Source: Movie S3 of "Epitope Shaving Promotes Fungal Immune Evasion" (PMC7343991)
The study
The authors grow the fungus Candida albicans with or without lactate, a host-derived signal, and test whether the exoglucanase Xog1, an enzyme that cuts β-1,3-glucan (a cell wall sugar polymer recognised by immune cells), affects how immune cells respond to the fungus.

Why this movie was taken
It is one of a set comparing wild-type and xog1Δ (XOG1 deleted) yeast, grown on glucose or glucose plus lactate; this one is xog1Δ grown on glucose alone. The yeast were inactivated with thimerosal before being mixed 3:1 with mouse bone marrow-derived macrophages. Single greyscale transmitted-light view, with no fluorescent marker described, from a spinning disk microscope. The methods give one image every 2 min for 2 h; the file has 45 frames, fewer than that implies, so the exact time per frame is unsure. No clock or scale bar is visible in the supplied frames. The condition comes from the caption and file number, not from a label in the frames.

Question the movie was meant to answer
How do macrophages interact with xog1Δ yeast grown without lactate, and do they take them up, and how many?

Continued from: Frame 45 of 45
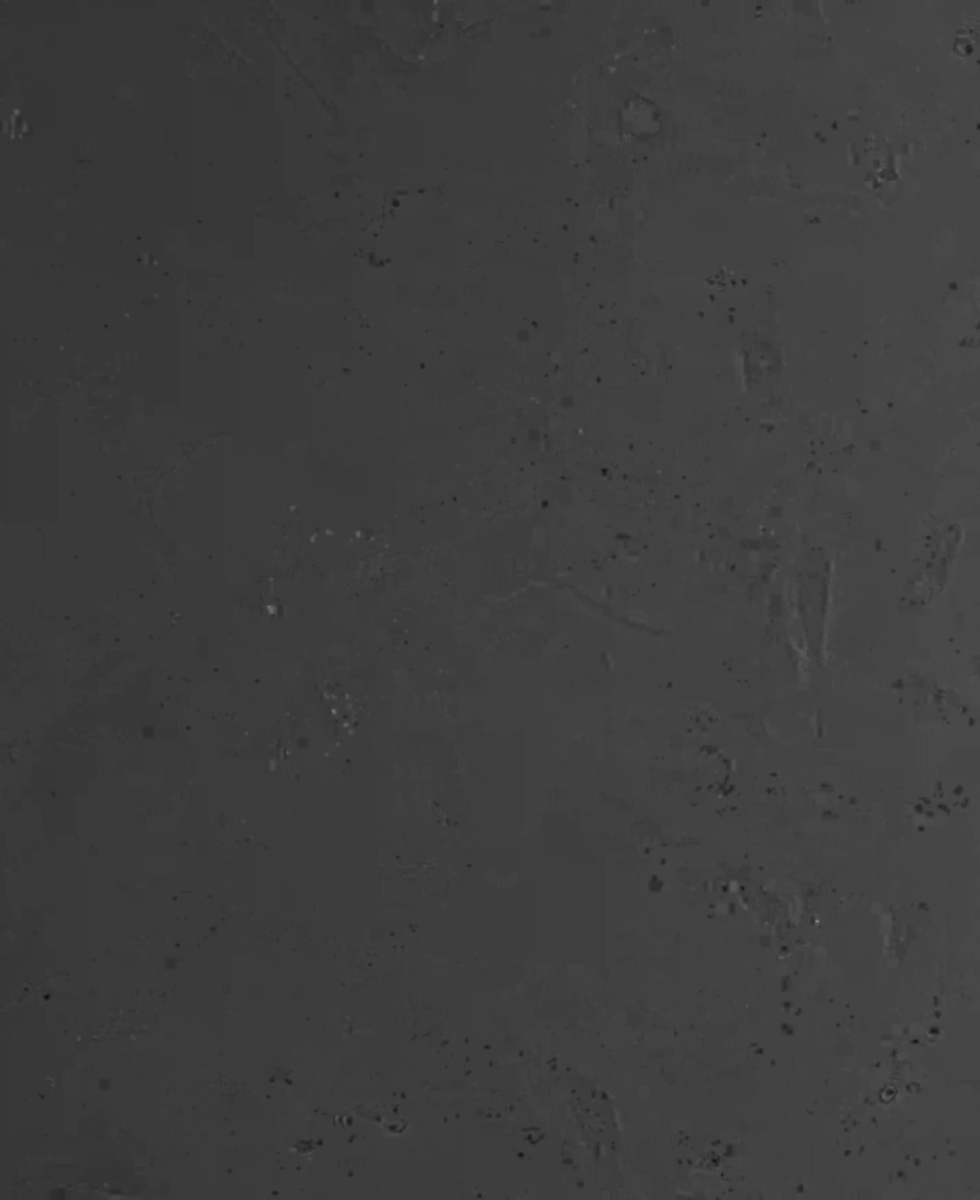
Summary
Macrophages probe their surroundings by extending and contracting actin-rich margins, and inactivated yeast reach them largely through drift. In other work, Dectin-1 binding to β-1,3-glucan drives uptake; receptor engagement is not visible here. At 2 min per frame the movie lasts about 88 min; spread over 2 h, about 2.7 min per frame.

In frames 1–5 (the first 8–11 min), some yeast stayed against macrophages while others drifted away. A budded pair ended beside a withdrawn process, and a single yeast met the tip of a granular macrophage in frame 4. In frames 5–8 that tip appeared to wrap the yeast, and a bright body stayed within it to frame 11. From about frame 6 (10–14 min) a granular cell body over a flat sheet rounded into a raised mass. It was two-lobed by frame 23 (44–60 min), round from frame 37 (72–98 min), then a pale, ragged disc by frames 44–45. Another compact macrophage swelled a smooth lobe and did not move. Most visible macrophages reshaped without travelling far. Yeast showed no evident budding or hyphal growth, as expected after inactivation. Detail faded to about frame 23 and returned by frame 26, and again near frame 42. Wild-type and lactate movies fade and recover at similar frames, so these are imaging changes, not yeast clearance.

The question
Partly. The macrophages touch and hold xog1Δ yeast, and one probably takes up at least one. Frames 4–11 show this best: the granular macrophage's tip meets a single yeast, flanks it and then encloses a round body, over about 8–11 min from contact. In other work, macrophages engulfed UV-killed C. albicans within 15 min of contact (PMC3305454). Closure is not seen, so swallowed yeast cannot be separated for certain from yeast wrapped or bound above or below the cell. Frames 26–45 show several dark bodies persisting in a crescent-shaped macrophage, probably the same cell. The movie gives no reliable uptake count: many yeast remain outside visible macrophages in frames 32 and 45, while others leave focus. Any effect of losing Xog1 or adding lactate requires counts from the matched movies.

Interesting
1. The crescent-shaped macrophage keeps the place and curved edge of the granular macrophage that wrapped a yeast in frames 5–8. Its four or five later bodies could mean repeated capture by one macrophage. Confidence is moderate for cell identity, low for uptake number, because two yeast outside its tip hold almost as steadily. Membrane-labelled macrophages and yeast carrying a pH-sensitive dye, imaged in three dimensions, would test this.

2. The raised macrophage repeatedly changed lobes without visible division, and a second compact cell slowly grew a smooth lobe. Contractile blebbing, injury or early death could explain both. Shape change is fairly certain; cause is not, and the raised mass may be a separate cell lying on a spread one. Death dyes, a myosin inhibitor and yeast-free controls would help distinguish these causes.

3. A withdrawing macrophage process ended beside a budded yeast pair in frame 4, while a neighbouring chain hardly moved. Retraction might gather bound yeast before engulfment. Confidence is low to moderate, since drift could coincide. Faster imaging with labelled actin, free beads to report flow, and Dectin-1 blockade would test it.

